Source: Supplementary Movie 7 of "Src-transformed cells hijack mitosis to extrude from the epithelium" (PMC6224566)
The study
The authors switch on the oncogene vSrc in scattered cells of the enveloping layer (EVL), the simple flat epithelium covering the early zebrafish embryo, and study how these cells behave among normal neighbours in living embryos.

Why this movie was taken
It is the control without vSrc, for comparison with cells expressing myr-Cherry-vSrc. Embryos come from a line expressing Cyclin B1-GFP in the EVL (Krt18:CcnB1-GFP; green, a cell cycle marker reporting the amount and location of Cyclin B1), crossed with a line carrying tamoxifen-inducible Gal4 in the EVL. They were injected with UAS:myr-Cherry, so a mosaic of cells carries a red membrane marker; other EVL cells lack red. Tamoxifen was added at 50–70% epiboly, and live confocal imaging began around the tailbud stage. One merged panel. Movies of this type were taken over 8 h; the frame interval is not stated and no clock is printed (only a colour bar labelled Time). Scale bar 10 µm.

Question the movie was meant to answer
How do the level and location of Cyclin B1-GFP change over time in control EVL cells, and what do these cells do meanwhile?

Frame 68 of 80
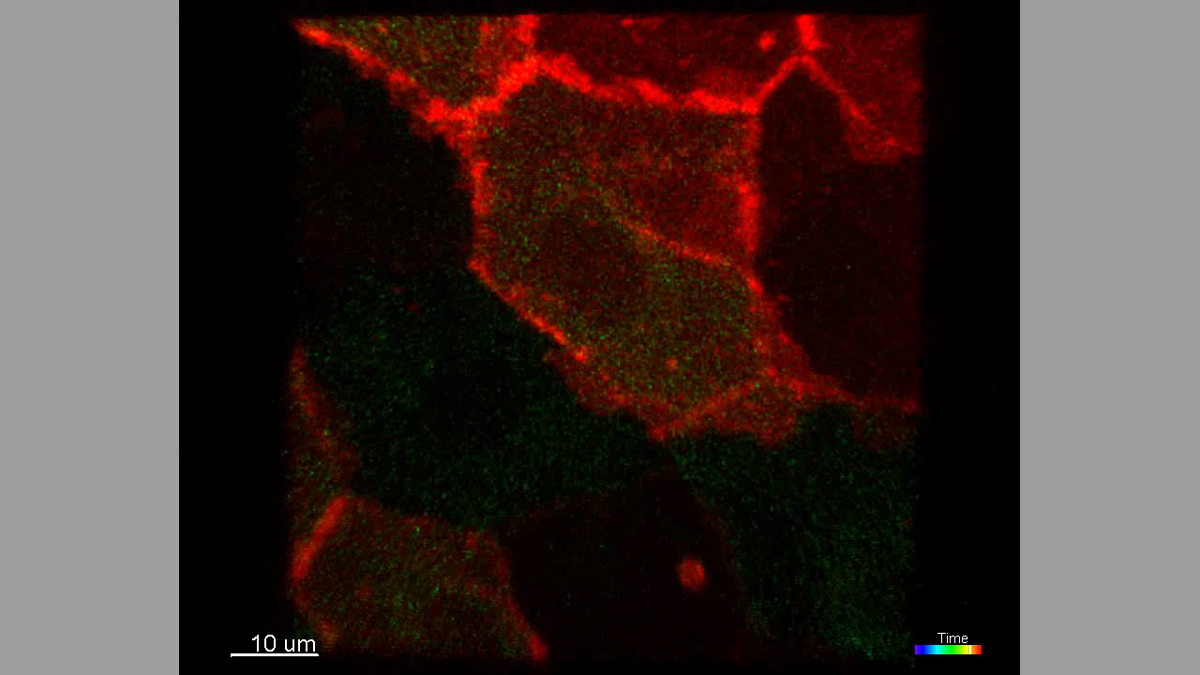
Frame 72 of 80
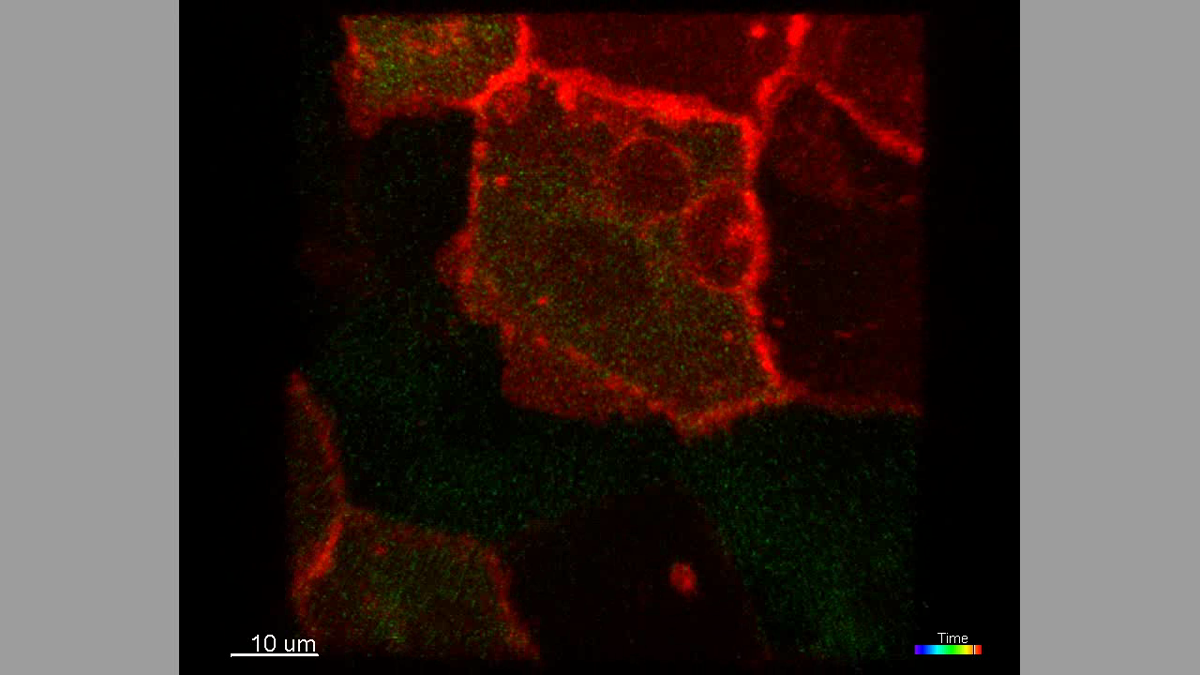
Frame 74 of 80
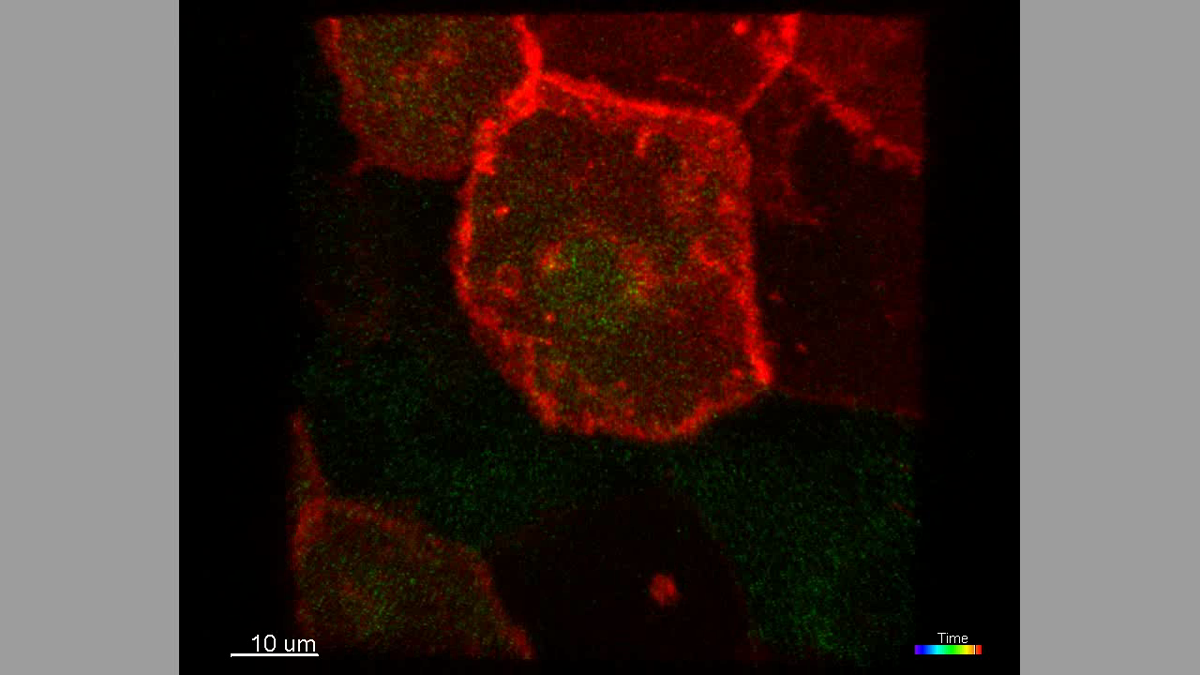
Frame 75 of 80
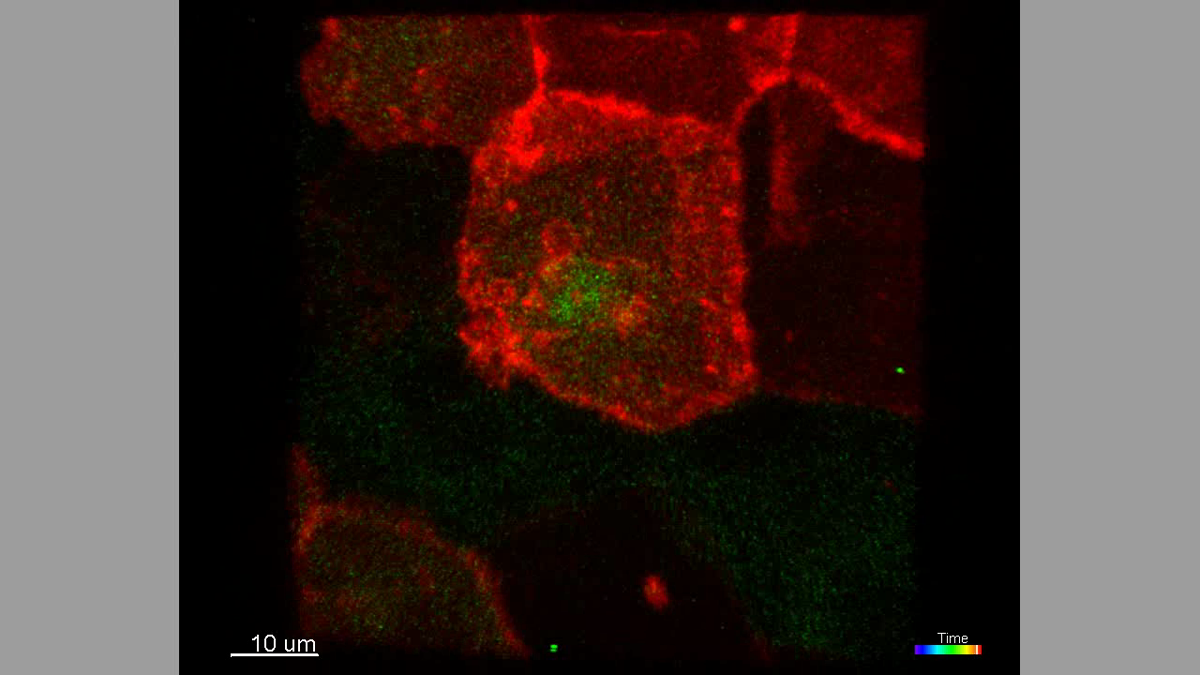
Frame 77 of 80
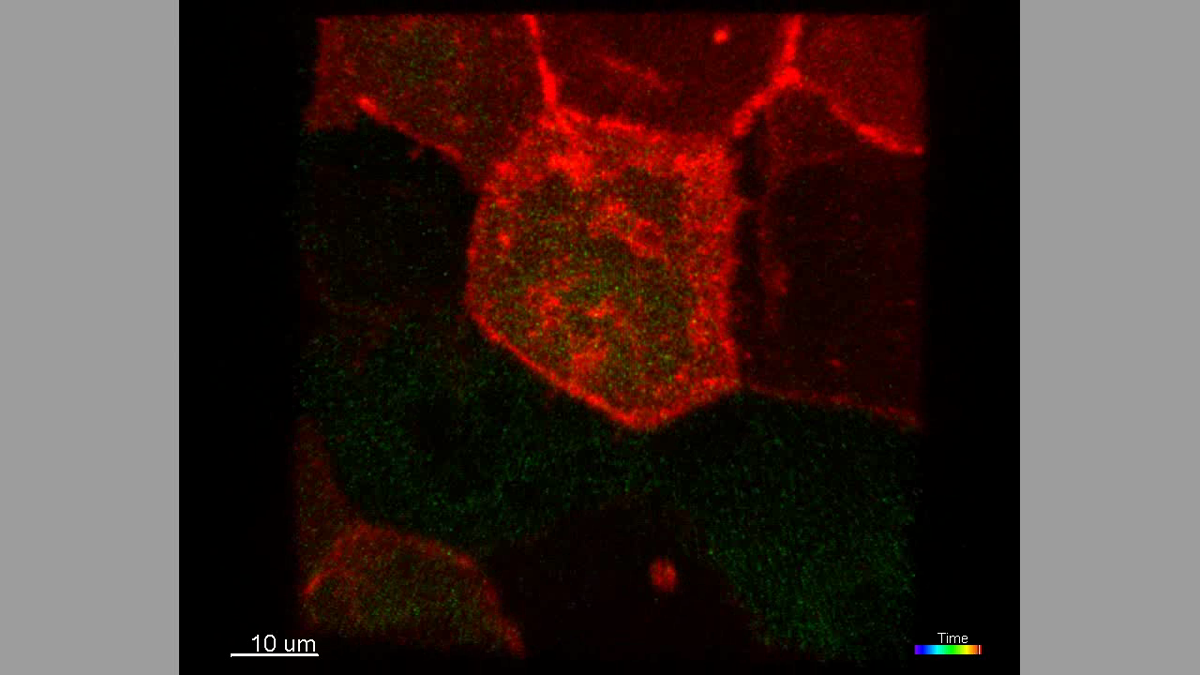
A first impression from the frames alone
A Cherry-rimmed, Cyclin-poor domain rounds up and becomes two smaller discs, possibly a deep cell dividing against the EVL. Seen: a Cyclin-poor region sharpens at 68, is a disc about 13 µm wide at 70-71, and is replaced at 72 by two discs of roughly 8-9 µm flanking its position. Rims fade at 73-74. The central cell's own nucleus stays visible throughout. Inference: a cell rounding and dividing while pressed into the EVL cell's basal membrane would give one large disc then two smaller ones, with the wrapped membrane forming the rim. Dividing vacuoles, macropinosomes or folds are alternatives.

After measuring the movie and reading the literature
One disc under the skin becomes two
In one skin cell of one normal zebrafish embryo, a dark patch outlined by that cell's membrane rounds into a disc and by the next frame is replaced by two smaller discs, possibly a hidden cell dividing below, though no nucleus or side view was available to prove it.

What would prove a hidden dividing cell, namely chromatin, a side view or a label in it, is absent from this movie. I could not run those tests, so division remains an inference from 1 event in 1 cell.

The EVL is one flat cell thick over motile, dividing deep cells. Only EVL cells make Cyclin B1-GFP here and some carry membrane Cherry, so an unlabelled body pressing from below should appear as a green hole with a red outline.

That pattern is seen. A green-poor area grows from about 74 to 163 µm² over frames 66-69 with loose edges and a straight red border at 68. At 70 it is a disc of 14.1 by 11.6 µm. At 72 two discs, about 8-12 µm, flank its former centre, and two green-poor areas remain at 73, farther apart. Green inside is at background. A ring detector peaks at 70-72 with a green deficit, but it did not list the left disc at 72 among its best hits, scored 71 only slightly above the earlier maximum, and scored both 73 sites below it.

Spread, round, then two fits mitosis, and stamps in Fig. 4a suggest about 6 min per frame. I put division at 60%. Several results pull the other way. Sphere volumes do not balance. Red is lower inside at 69 and in one disc at 72, which a vacuole could give. Two rimless patches already lay under the cell at 53, so two cells shifting past is a real rival at 20%. Engulfment of a dying cell, known for EVL cells (PMC13522565), is at 11%; no large rimmed body persists after 73, but the host's own mitosis blurs that test.

It repeated in 0 of 4 other movies opened. Movie 8 has further Cyclin-poor discs with no followed split; the other three lack a suitable marker.

The paper prints the one-disc stage in Fig. 4a at 6:00, unmarked, and not the two-disc stage. Text and supplements searched by word are silent; supplementary figures were not viewed. Eight searches found EVL phagocytosis, deep-cell movement and epiblast division, but not this imprint.

Deep cells dividing under the EVL is established knowledge, so if right this is a new view of an ordinary event. The host's mitosis soon after is one coincidence, and its Cyclin was already rising.

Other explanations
1. Two underlying cells shifting, no division: about 20%. For: two patches coexist at 53 and others come and go at 52-61; sampling about 6 min. Against: two similar discs appear at once either side of the first, and the first is gone.
2. Apoptotic deep cell fragmenting and being engulfed by the EVL: about 11%. For: known in EVL (PMC13522565); a cup would be Cherry-rimmed. Against: two similar large bodies; no rimmed body of that size after 73, only rings of a few µm. Host mitosis and focus change at 74 weaken this test, and no death marker exists.
3. Macropinosome or vacuole dividing: about 5%. For: rimmed, green at background, red lower inside at 69 and in one disc at 72. Against: begins as an angular area with a straight border (68); 13 µm is large; red higher inside at 70-71. Untested without dye.
4. Basal folds, neighbour protrusions or host pre-mitotic reshaping: about 4%. For: basal ruffles are common here, host enters mitosis at 74. Against: closed outlines, background green.
5. Display artefact: under 1% (the disc is also in print).

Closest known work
Nearest opened: PMC13522565 (passages). Zebrafish EVL cells wrap bodies from below in basal phagocytic cups. Same: EVL base around a rounded body. Differs: targets are dying; I found no dividing target in the passages read. Left as new, if the reading is right: one example of the imprint of a dividing cell on an EVL cell.
PMC6224566 (source, passages and Fig. 4): prints the one-disc stage without comment.
PMC3744077 (passages): deep cells move toward and away from the EVL without bias up to 50% epiboly; earlier stage, nuclei tracked, no imprint.
PMC7335183 (passages): oriented division of gastrula epiblast cells; no EVL deformation in passages read.
PMC2700972, PMC10020738: abstracts only (EVL basal protrusions; basal cell height shaping cells above in mouse skin).
8 searches made (my earlier figure of nine was wrong); none returned this event. They cover open papers by title and abstract only.

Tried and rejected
Splice or repeat artefact (none). Host nucleus mistaken for the disc (separate). Chance ring (no earlier match in score plus green deficit, but the left disc at 72 was not among its top hits). Volume balance (does not close). Large phagosome after 73 (not seen, weak test). Fits at 71, right disc at 72 and second at 73 (unreliable). Repeats in Movies 1, 3, 4, 8 (0 of 4). Corrected from my first version: red is not always raised inside; two areas, not one, persist at 73; searches number 8.

